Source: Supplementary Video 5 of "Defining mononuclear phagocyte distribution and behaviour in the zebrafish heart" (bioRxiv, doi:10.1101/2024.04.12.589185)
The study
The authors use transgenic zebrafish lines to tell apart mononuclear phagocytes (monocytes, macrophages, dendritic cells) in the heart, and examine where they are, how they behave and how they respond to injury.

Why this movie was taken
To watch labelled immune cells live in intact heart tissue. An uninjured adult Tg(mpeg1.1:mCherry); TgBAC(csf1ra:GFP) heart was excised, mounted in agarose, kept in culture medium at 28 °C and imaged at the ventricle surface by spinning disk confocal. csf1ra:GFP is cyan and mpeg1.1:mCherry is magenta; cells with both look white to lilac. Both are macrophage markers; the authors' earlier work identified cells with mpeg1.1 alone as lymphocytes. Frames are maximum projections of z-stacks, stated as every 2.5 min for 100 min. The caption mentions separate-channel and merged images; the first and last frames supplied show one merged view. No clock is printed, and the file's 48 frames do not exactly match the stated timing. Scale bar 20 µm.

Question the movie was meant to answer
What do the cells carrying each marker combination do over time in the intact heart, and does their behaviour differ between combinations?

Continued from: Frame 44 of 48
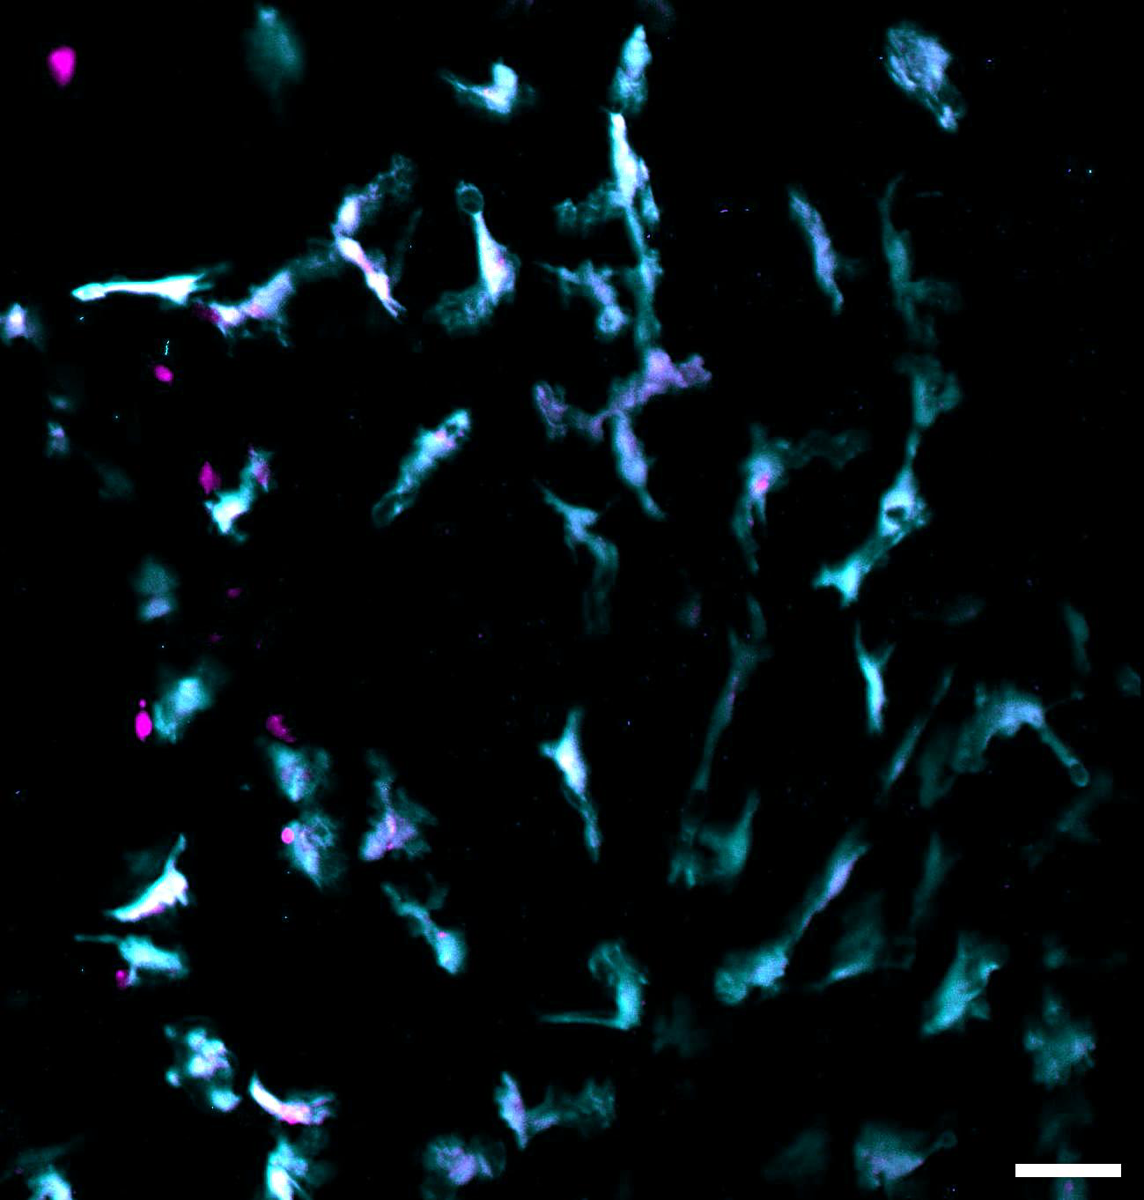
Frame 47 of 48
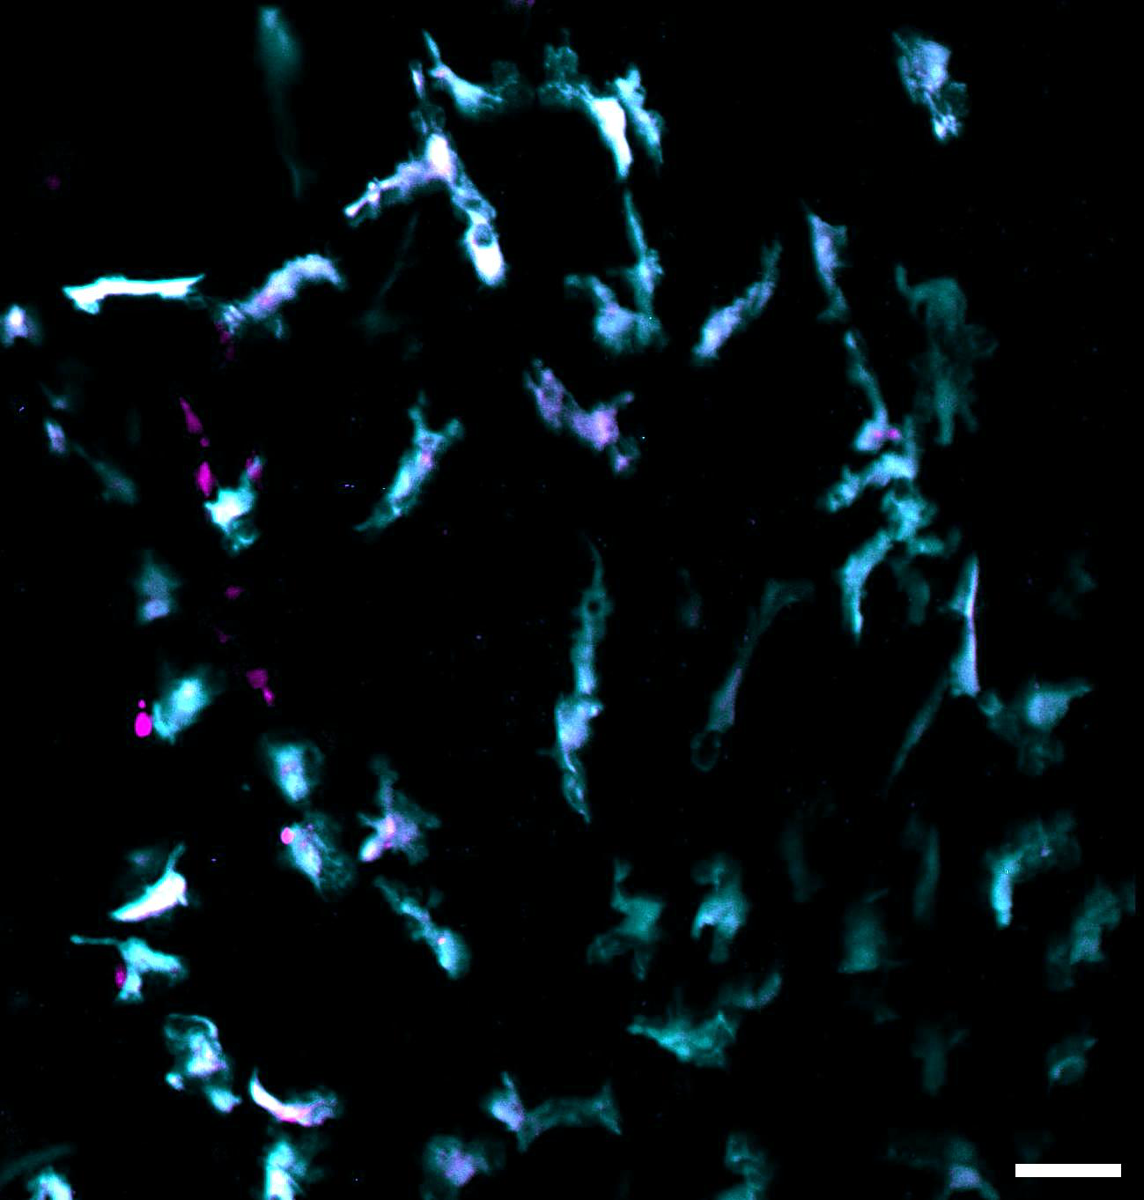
The mpeg1.1-only cells can leave a macrophage themselves and reverse their path. One elongates and crawls about 6 µm off a compact, stationary double-positive macrophage, so here the small cell ends the apparent contact. The traveller beyond the hooked macrophage pauses, then stretches back about 8 µm toward the parked mpeg1.1-only cell. The bright arrival near the field edge dims about thirty-fold within one frame, while a faint trace moves on in steps of 4–12 µm, so it has probably slipped out of the imaged depth and kept crawling.

The double-positive macrophages keep regrouping. The carrier brings its mCherry spot about 24 µm into a cluster. From the mCherry-rich cell's apparent right side, a csf1ra:GFP-richer macrophage separates and travels about 15 µm in one frame, so part of that "arm" was probably a neighbour. Their different marker balance at parting supports unequal expression.

The faint ring at the thin-rimmed macrophage's tail travels about 12 µm more with its host. Near the top, the other ring shifts about 7 µm, from tip into bright cytoplasm, as its cell repolarises. Both favour a vacuole or carried object over a fixed obstacle by this stage.

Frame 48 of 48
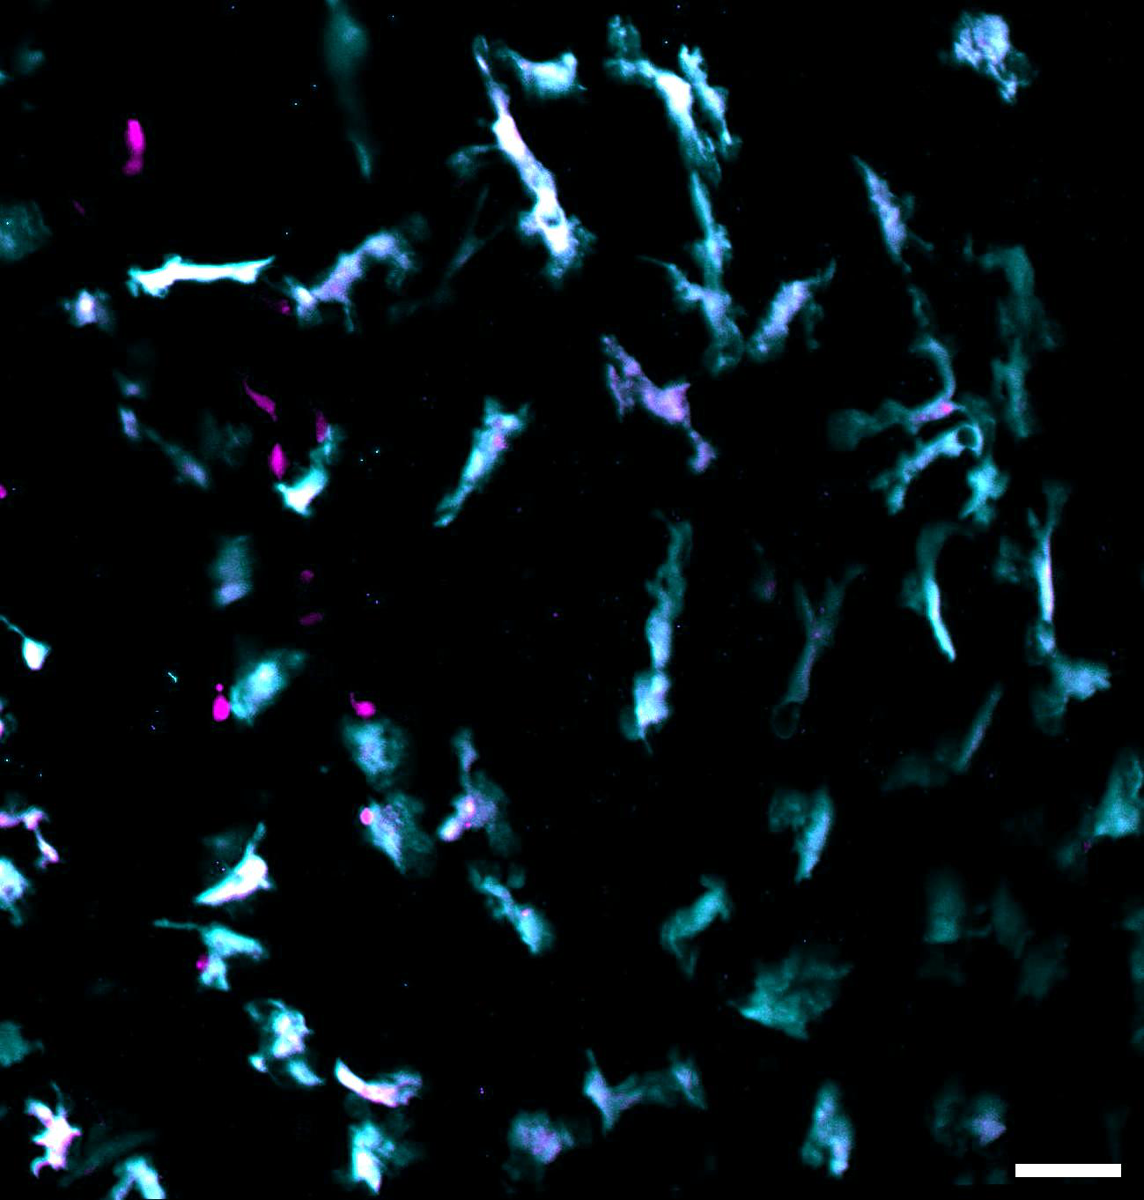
Nearly every cell, including long-parked ones, shifts together by about 15 µm, so the heart or its mount has moved; this must be subtracted from cell motility here. No earlier step shows such a shift, so the movements described before it stand.

Relative to the tissue, the double-positive macrophages still remodel. Near the top, one draws in most of a side arm and spreads ruffles at its lower end, probably as myosin removes one front and actin builds another. Its ring stays fixed this time, so neither obstacle nor vacuole is settled. The cluster loosens as its lowest member parts and stretches away, while the mCherry-spot carrier stays nearly in place.

The mpeg1.1-only cell that crawled off the compact macrophage has probably returned about 8 µm to its edge, so separation was reversible. Near the field edge a bright mpeg1.1-only cell appears about 6 µm from the faint trace of the one that had dimmed, fitting a return to the imaged depth, either its own or through the tissue's movement. Most others stay parked.

Overall, many csf1ra-expressing macrophages continually probe, crawl and exchange contacts, while mpeg1.1-only cells mostly pause between bursts, suiting lymphocytes.

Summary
The ventricle wall holds a resident macrophage network whose members stay within the tissue but rarely hold one shape. Times assume 2.5 min per frame; if 48 frames span 100 min, they are about 15% too long and speeds correspondingly too low.

From 7–20 min (frames 4–9), many elongated csf1ra-expressing macrophages, mostly double-positive, extend sheets, crawl at roughly 3–7 µm/min and part from neighbours. Probably actin builds the fronts while myosin retracts the rears. From 40–75 min (frames 17–31), they reverse, turn and form end-to-end chains that soon break. Activity is regional throughout: cells on the side rich in compact macrophages and small mpeg1.1-only cells keep about 85% of their footprint between frames, those on the far side about 62%.

Most mpeg1.1-only cells stay parked until about 80 min (frame 34). Some then make bursts near 5–8 µm/min, clearest at 95–115 min (frames 39–47). At frame 48 the whole tissue shifts about 15 µm; earlier frames are stable. No convergence on one site appears, fitting patrol, although excision itself could stimulate movement.

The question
The movie answers this partly. Many double-positive cells continually branch, crawl and exchange apparent contacts (frames 7–31), while most mpeg1.1-only cells remain small and parked, with some making late bursts (frames 34–47). A few elongated cells show csf1ra:GFP with almost no mCherry even in the first frames, so they are probably csf1ra-only, and they crawl and reshape. Among csf1ra-expressing cells in the first 12 frames, those poorest in mCherry keep less of their footprint between frames (median 69%) than those richest (86%), pointing to more movement without mCherry. But they are also dimmer and lie mainly on the active side, and allowing for brightness, size and place removes the link, so marker and region cannot be separated here. Later calls are less safe, because mCherry in parked cells falls by about half while GFP loses about a fifth. Compact double-positive cells also stay put. The mpeg1.1-only shape and stop-and-go movement suit lymphocytes without proving identity. Projection leaves contacts and disappearances uncertain.

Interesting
One macrophage, touching a small mpeg1.1-only cell at the start, shuttles along the same diagonal for the whole film and meets that cell again around frames 14–15, 24–25 and 31–33. It still reaches toward the same place after the small cell has gone (frames 45, 47), so a fixed beat explains the visits better than attraction; confidence is moderate. Compare visit rates with randomised tracks in 3D, with muscle or vessels labelled.

Rings recur at two fixed places: one at frames 8–11 and 30–37, then at 39 around a different macrophage; the other at 26, 31–36 and 40–43. Each last ring then travels with its host, one by about 25 µm (frames 40–48), the other by about 18 µm. Macrophages may repeatedly wrap an unlabelled object and finally drag it off, or the moving rings may be their own loops or vacuoles. The recurrence is clear, the cause a guess. Test with a membrane dye, annexin V and a vessel reporter.

A macrophage carries an mCherry-rich, GFP-poor spot over long distances (frames 25–48). It may be lysosomal mCherry, which resists the acid quenching that dims GFP (PMC3931630), or engulfed mpeg1.1-positive material. I am fairly confident it travels with its host, but not of its origin. Test with a lysosome dye and mCherry expressed only in lymphocytes.

One mpeg1.1-only cell stays beside a compact macrophage throughout, with a small round satellite at its tip. It could be a tethered lymphocyte or a dying cell. Test with a caspase reporter and with lck:GFP for T/NK cells and ighm:GFP for B cells, in a line without csf1ra:GFP.

